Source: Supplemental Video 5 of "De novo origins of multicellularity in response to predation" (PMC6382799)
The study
The authors kept outcrossed populations of the normally unicellular green alga Chlamydomonas reinhardtii for about 50 weekly transfers with or without the filter-feeding predator Paramecium tetraurelia, then isolated clonal strains and compared their life cycles.

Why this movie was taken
It is one of a set of time-lapses, one per strain, used to describe how each strain grows and reproduces. By file order and the text it shows strain B2-01, isolated from predator-exposed population B2; the frames carry no strain label. The isolate was grown without added predators in liquid TAP medium in a 96-well plate. Single panel, light microscopy at 200x, focused near the centre and bottom of a well; no fluorescent marker is described, and the algae appear green. The methods give one image every 30 min for 72 h, but this file has only 91 frames, so its exact span is unsure. No clock or scale bar is visible in the frames supplied; C. reinhardtii cells are about 10 µm across.

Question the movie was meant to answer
How do cells of this strain grow and reproduce over time, and what happens to the offspring after division?

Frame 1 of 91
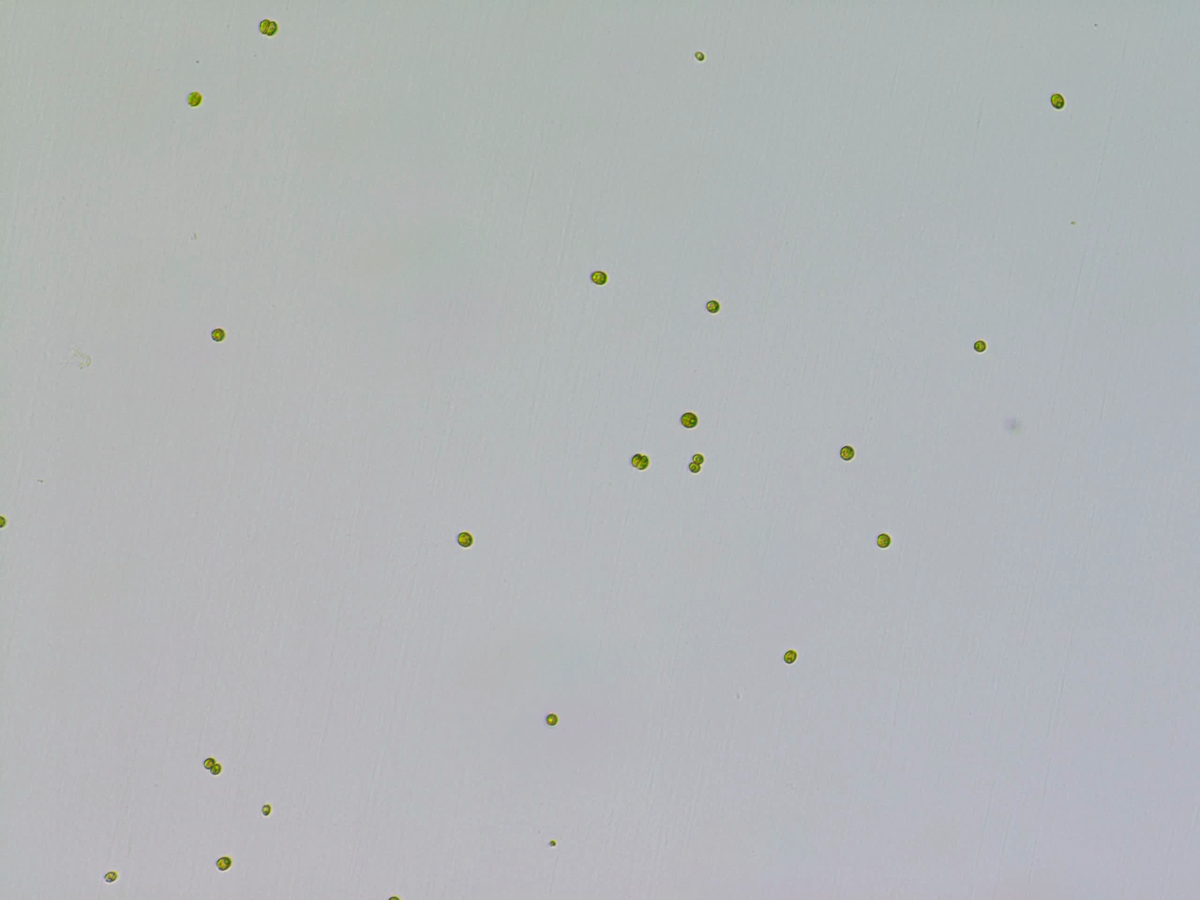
The culture starts as a sparse, mostly unicellular population of *Chlamydomonas reinhardtii*, with about twenty cells or pairs settled separately near the well floor. Each cell is largely filled by one cup-shaped chloroplast, whose chlorophyll provides most of the contrast. TAP medium supplies acetate as well as nutrients, so cells can grow both by photosynthesis and on acetate.

In well-studied laboratory strains, a cell enlarges severalfold in G1, then divides rapidly two or more times inside its mother wall (multiple fission). The daughters secrete a lytic enzyme that digests this wall, and they swim off on new flagella. A multicellular life cycle could arise if daughters stayed bound by wall or matrix, so the movie tests whether this isolate from a predator-exposed population releases its offspring or keeps them together. With no predator in the well, any grouping would not need its immediate presence.

Cell size varies clearly between individuals, which suggests an unsynchronised culture at different points of G1. Most cells are single and round to slightly oval, and a few are closely paired. The pairs are probably recent divisions, though two cells touching by chance would look the same. No larger cluster is present, and flagella are not resolved, so motility cannot be judged yet.

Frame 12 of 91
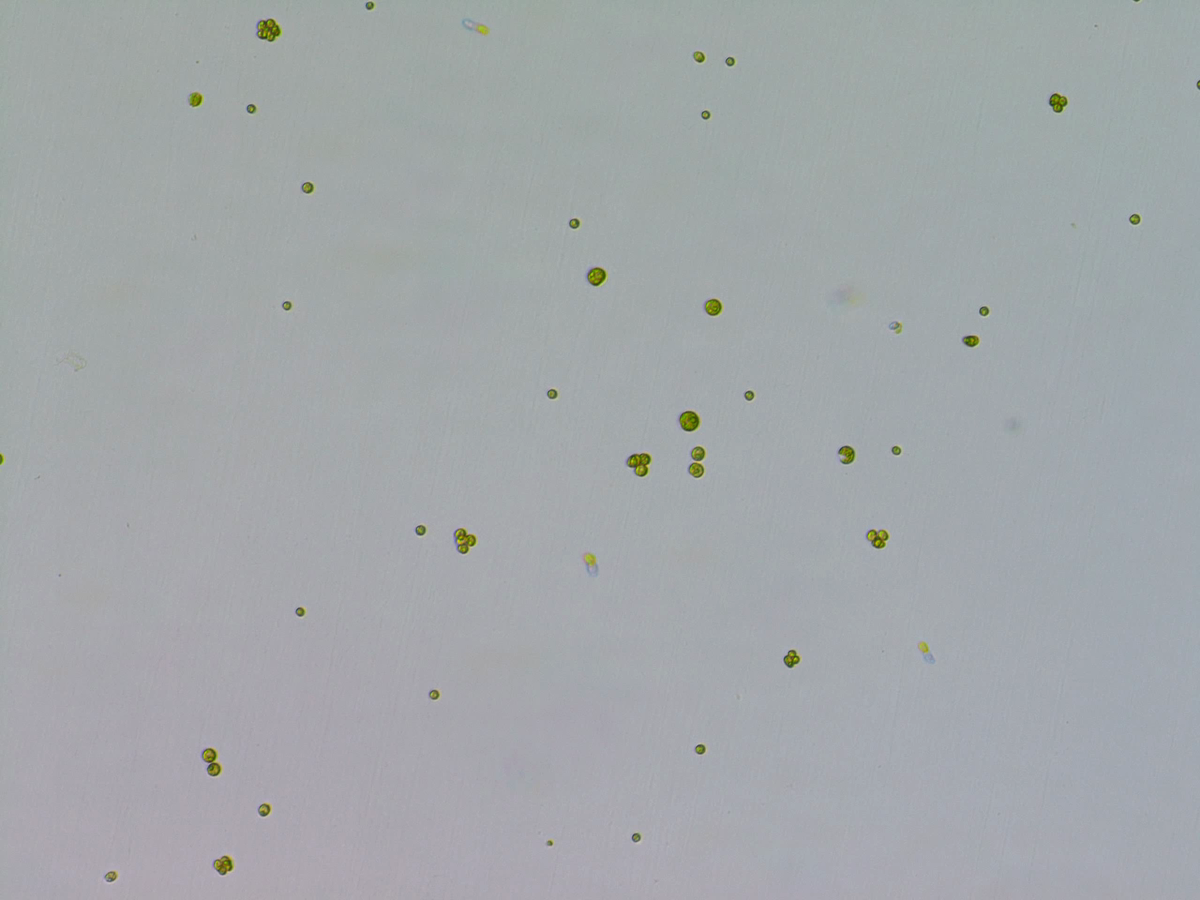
The settled cells are growing and dividing where they lie, while a second population of small, single, mobile cells moves through the field. Several mothers that were round at the start, together with the paired cells at the upper left and centre, have become tight clusters of about three to eight cells. That is multiple fission, with daughters still together several frames after the first cleavages. The lobed outlines show no clear mother wall, so a stretched wall, matrix or delayed hatching could each hold them.

Other cells remain in G1: the large central cell has roughly doubled in volume without cleaving, and two pairs have enlarged and loosened.

The small cells change position between frames, and some are doubled into displaced images, as expected if they swam during exposure. They are probably newly released flagellated daughters, many from outside the field. One settled cell on the left vanished as three small cells appeared nearby, suggesting hatching, although departure is possible. This strain therefore seems to produce both free cells and clusters.

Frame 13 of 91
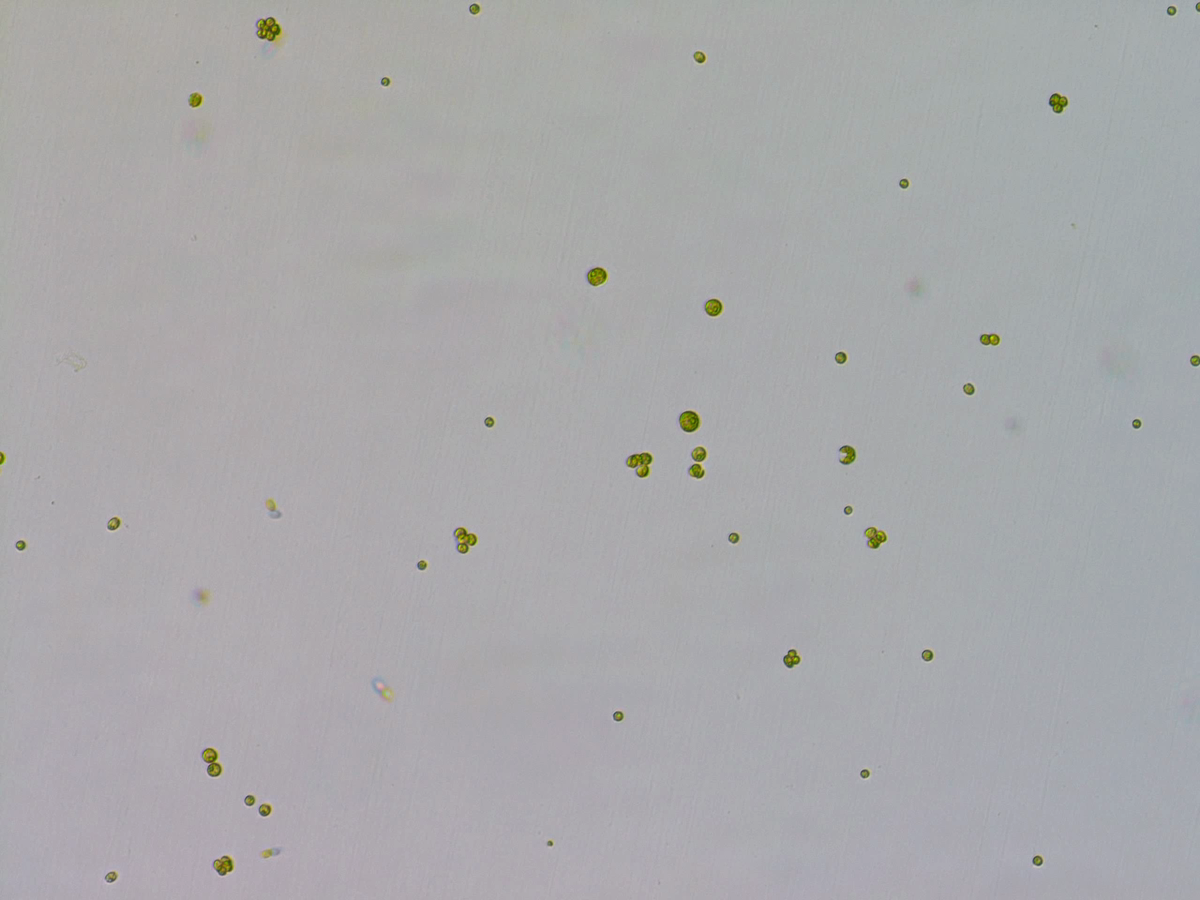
Over this single interval, the sessile clusters hold their offspring while free cells keep exchanging places around them. Every multi-celled cluster from the last frame remains at its site with no obvious loss of daughters. The cluster below the large cell with the clear pocket has changed orientation without coming apart, so its cells are probably held together by wall or matrix, although delayed hatching still fits.

Most small single cells have left their earlier positions and others have appeared, some again in displaced double images, which supports swimming rather than growth in place. A close pair now lies slightly away from where an oval cell sat on the right. That cell may have divided, but its shifted position means arriving swimmers could equally explain it. The lower member of the central pair also looks newly lobed, perhaps an early cleavage.

The largest cells remain undivided. One still has a clear pocket at its edge, probably the opening of its chloroplast cup.

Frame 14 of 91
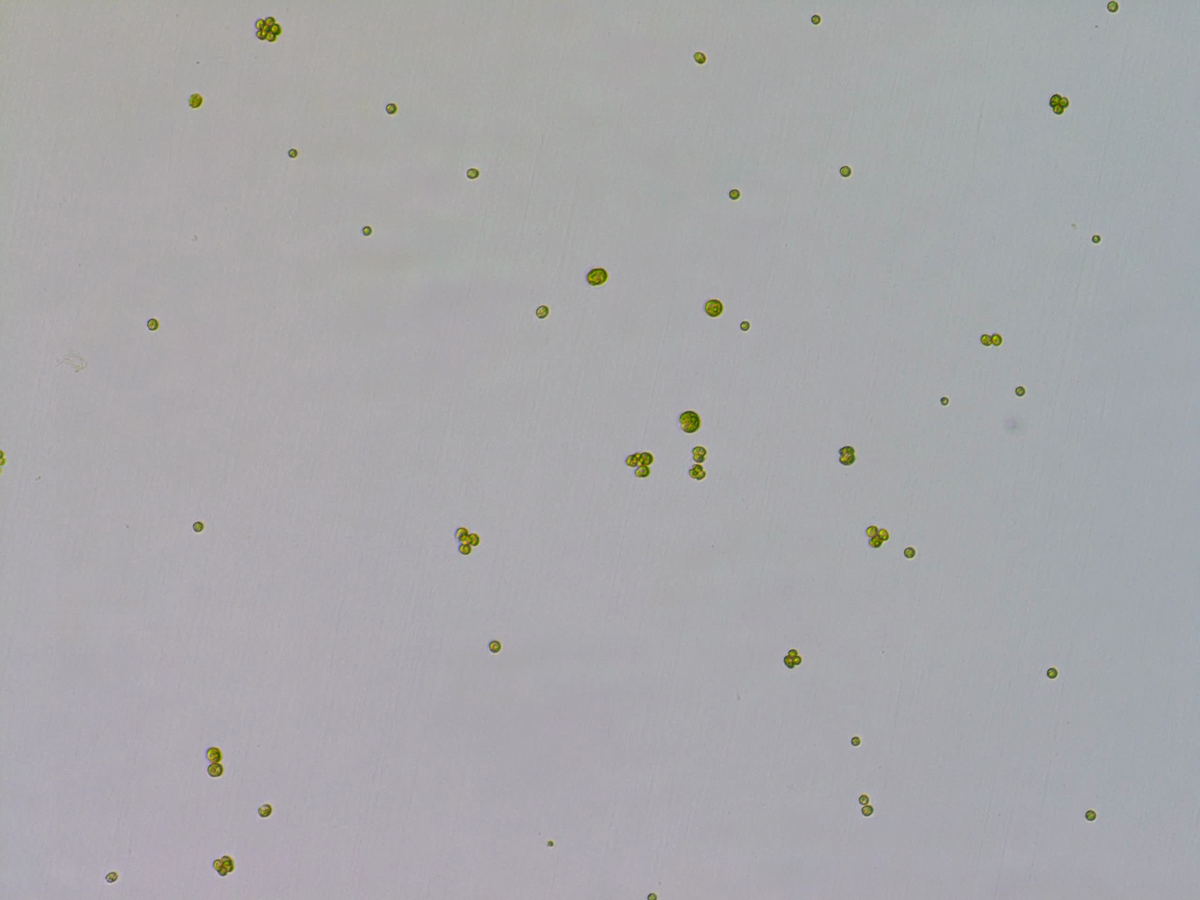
The large cell with the clear pocket has begun to divide. It is now notched on both sides and split into at least two lobes, without drifting from its site. The split runs through the former pocket, which may therefore have been an early furrow rather than only the chloroplast-cup opening. In other work on *Chlamydomonas*, the first furrow starts on one side of the cell and then extends around it (PMC3273483), which fits a one-sided pocket becoming a two-sided notch. Growth over many frames followed by cleavage within one or two intervals matches a long G1 and brief division.

Both members of the central pair now look lobed, which strengthens the earlier hint of cleavage. Its partners appear to be dividing while still side by side, one way a group could grow without recruiting cells.

Two more large mothers may be starting too: the biggest central cell has a first shallow notch at its edge, and the left-hand cell of the two above it has become oval. Its right-hand neighbour is still round.

Established clusters keep their cells, while most free singles have again changed position. The right-hand pair stays put, but a new pair at lower right, where no cell sat before, shows that arriving cells can mimic division.

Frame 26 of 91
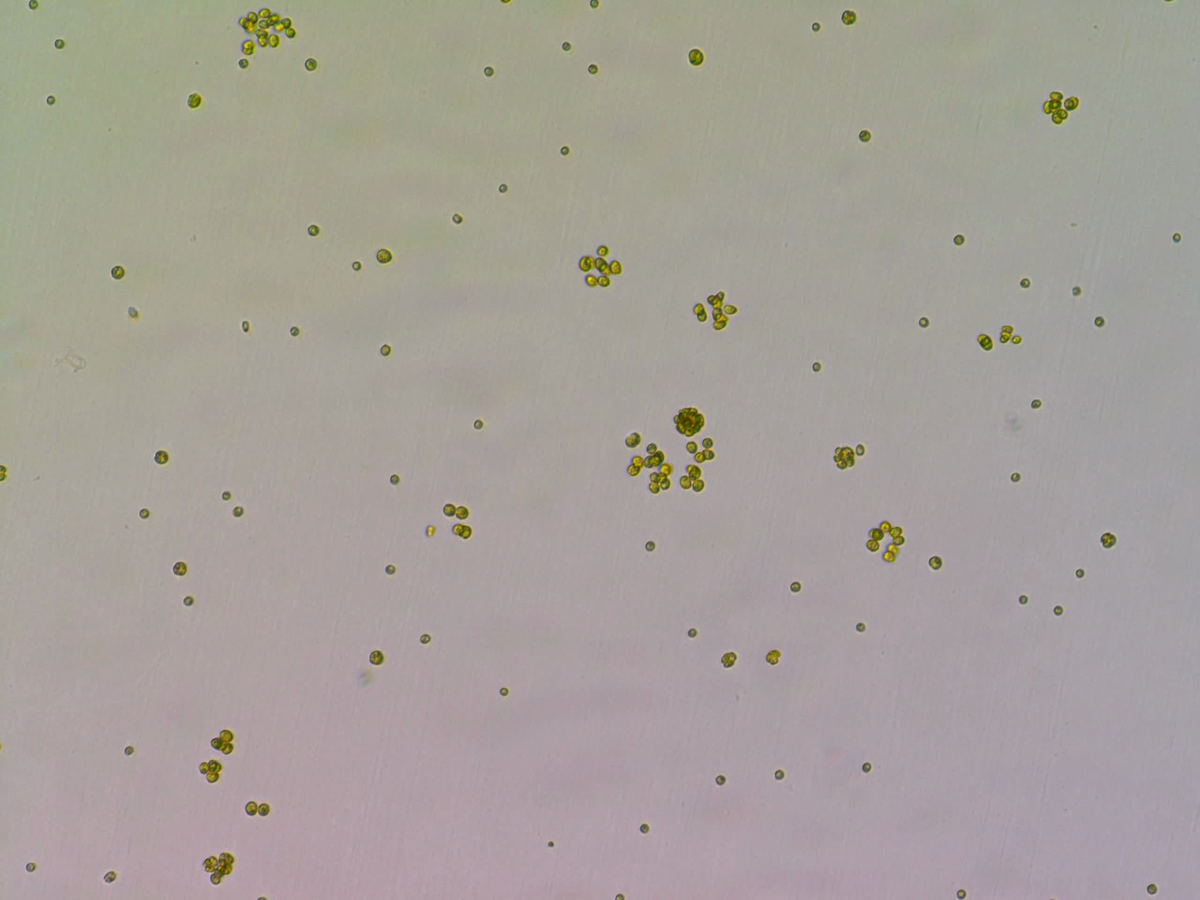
The last large mothers have now divided by multiple fission, and the clusters behave in two ways: most keep their offspring, while some let cells go. The big central cell cleaved early in this interval and remains a compact ball of many daughters, probably still inside its mother wall. The two large cells above it cleaved too, then loosened into groups of roughly seven or eight. Their daughters now sit with clear gaps yet stay at the mother's site, so either an unseen matrix tethers them or they hatched without swimming away.

Older clusters also grow by division of their own members: both central partners became small clusters side by side, and the uppermost group roughly doubled.

Retention is incomplete. The four-celled cluster below and right of centre opened and broke up, and the one left of centre expanded, then abruptly lost several cells. Free singles have more than doubled, consistent with such release here and beyond the field. Delayed hatching therefore explains some earlier clusters better than permanent attachment.

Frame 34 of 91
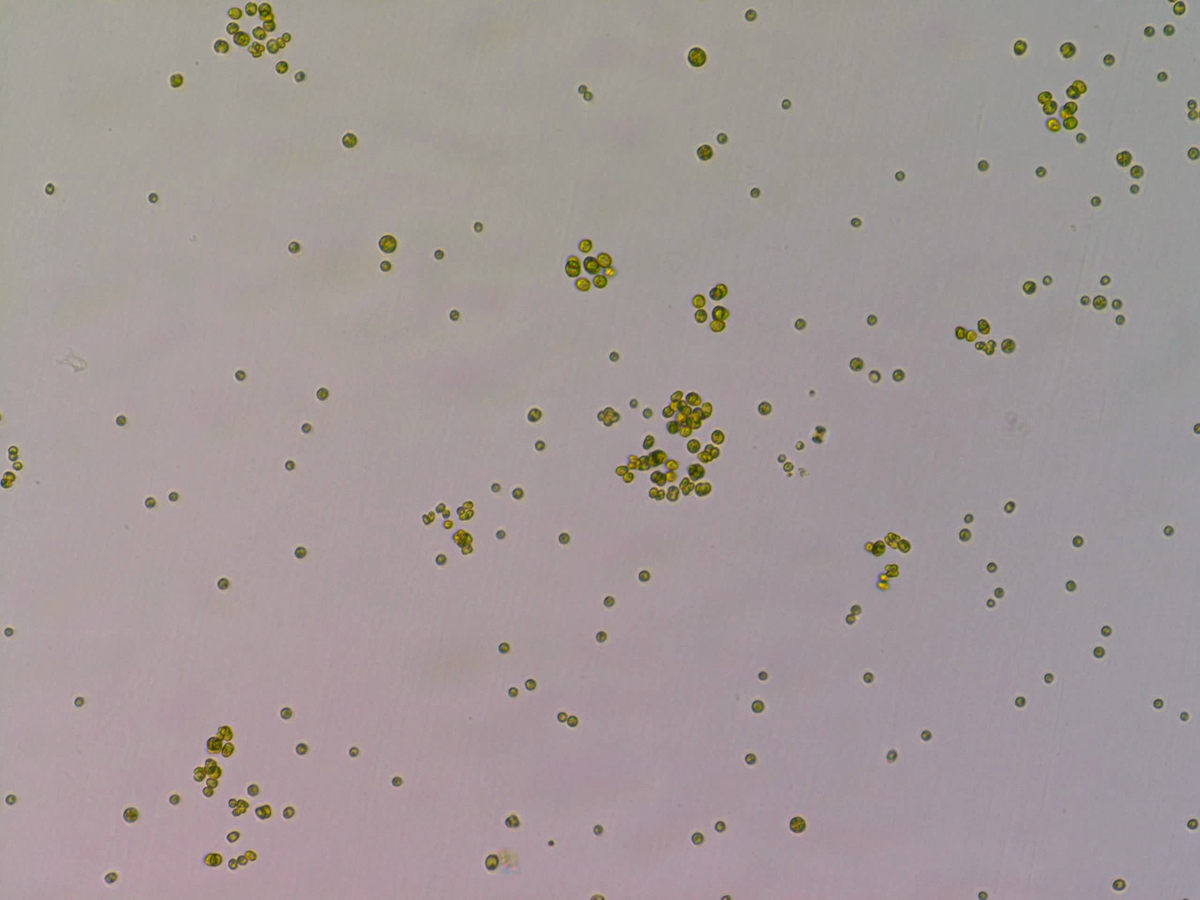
The central ball has opened without dispersing its offspring: it stays compact at first, then abruptly loosens into distinct daughters that remain piled at the mother's site. This suggests that wall breakdown and separation are different steps here, with daughters probably still held by residual wall or matrix, or lacking working flagella.

Daughters in the two groups above it have mostly kept their loose arrangement while enlarging, so retained cells re-enter G1. The left-of-centre group shows the next step, as its few lobed members divide and spread into about ten small cells. One cell at the edge of the central colony apparently drifts outward and becomes a tight four-celled cluster.

Other groups come apart. The small cluster right of centre scatters early, leaving only a few tiny remnants, and the lowest-left one spreads out. The ring at lower right later splits into two subgroups. Free singles have nearly doubled, and most still change position. Two that stayed settled have enlarged markedly, probably approaching fission.

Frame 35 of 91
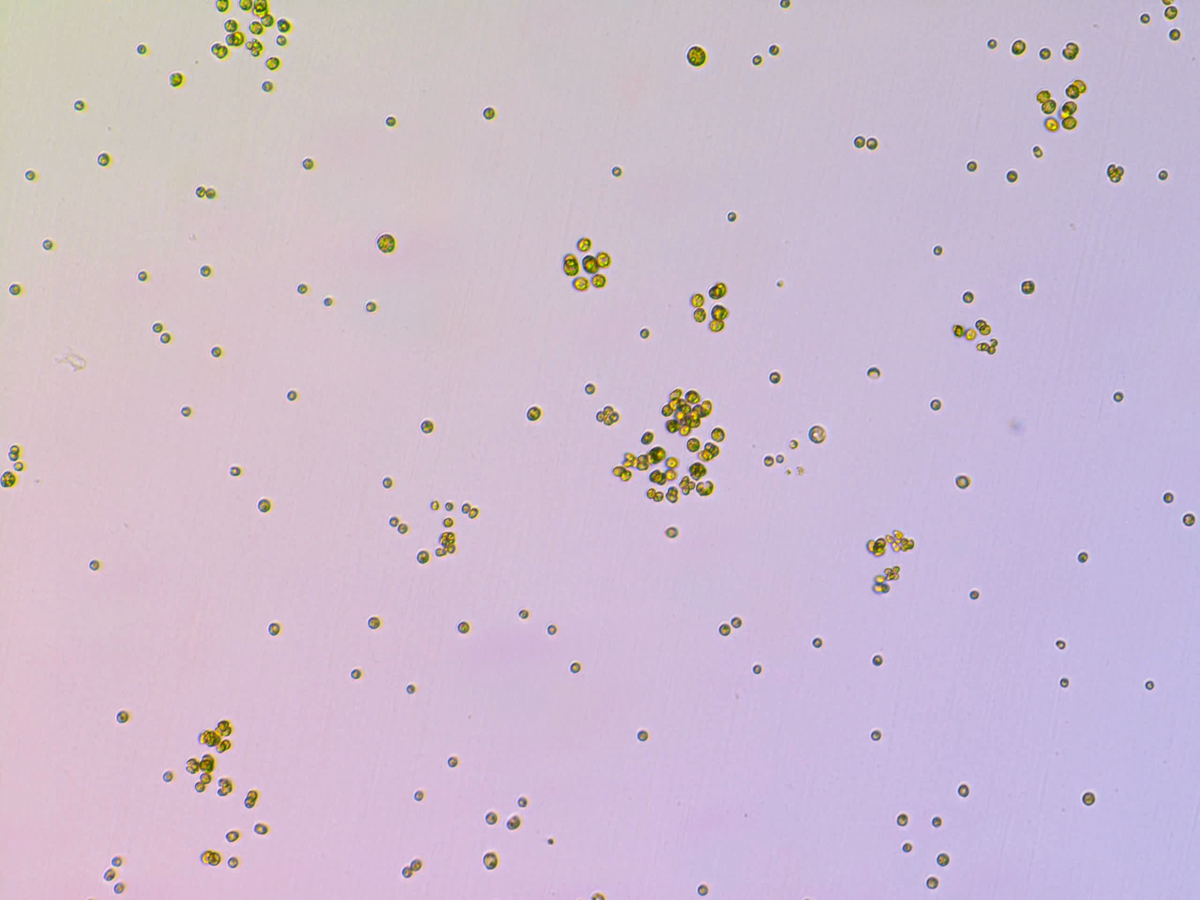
The population is still doing both things at once: colonies hold most of their offspring through another interval while single cells exchange around them. The central colony, the two loose groups above it and the adjacent four-celled cluster all keep their arrangement, and that persistence favours a physical tether or non-motile daughters over brief hatching delay.

In the ring at lower right, compact members of both subgroups have resolved into more, smaller cells. This is probably late cleavage or mother-wall opening within the group, and the daughters remain beside their siblings.

Cells are lost mainly at the margins. The left-of-centre group opens further as one tight subcluster thins, and the right-hand group loses a larger peripheral cell.

Free singles show no clear net increase, and almost all have changed position, including some fairly large ones, so mobility is not confined to new daughters. The two large settled cells remain uncleaved. Among the scattered remnants, a pale round cell now lies where a constricted dark body was; it could be a swollen, damaged cell or a new arrival.

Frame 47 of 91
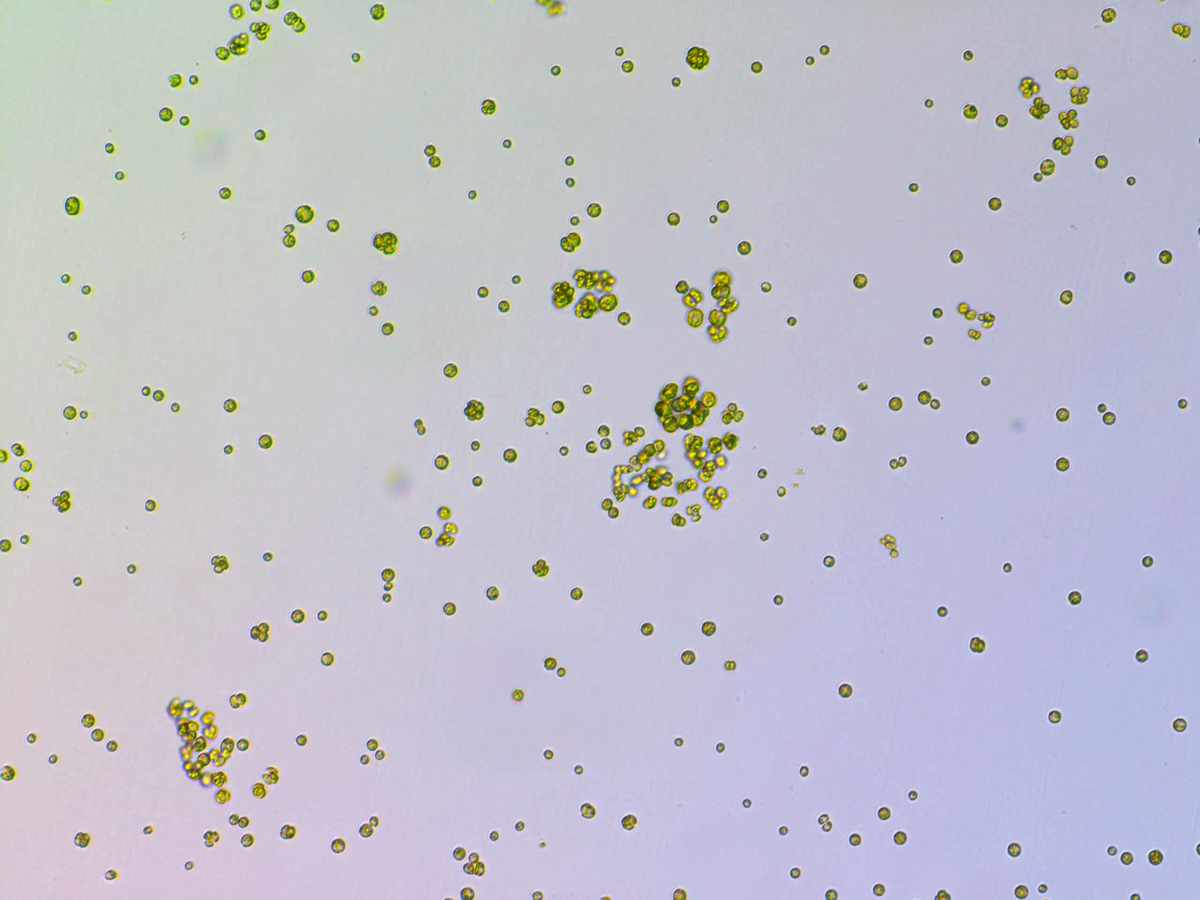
The retained offspring have completed another G1, and many are now dividing inside their colonies, so these groups grow clonally, by nested rounds of fission. In the two loose groups above the central colony, members enlarge for most of the interval, then become lobed near its end. Most upper-right members become tight clusters of roughly four, spread slightly apart. The central colony is out of step internally: its upper members stay large and packed while its lower part fills with smaller daughters.

The two large settled cells finally cleave, both only in the last frames, and new small clusters appear among the singles, which have risen by roughly half.

Retention still fails in places. The left-of-centre group quickly drops to a few cells, the lower-right ring shrinks gradually to about four, and the four-celled cluster beside the central colony loosens and disperses, so its earlier persistence was probably delayed release. The pale swollen cell shrivels in place, supporting damage over arrival.

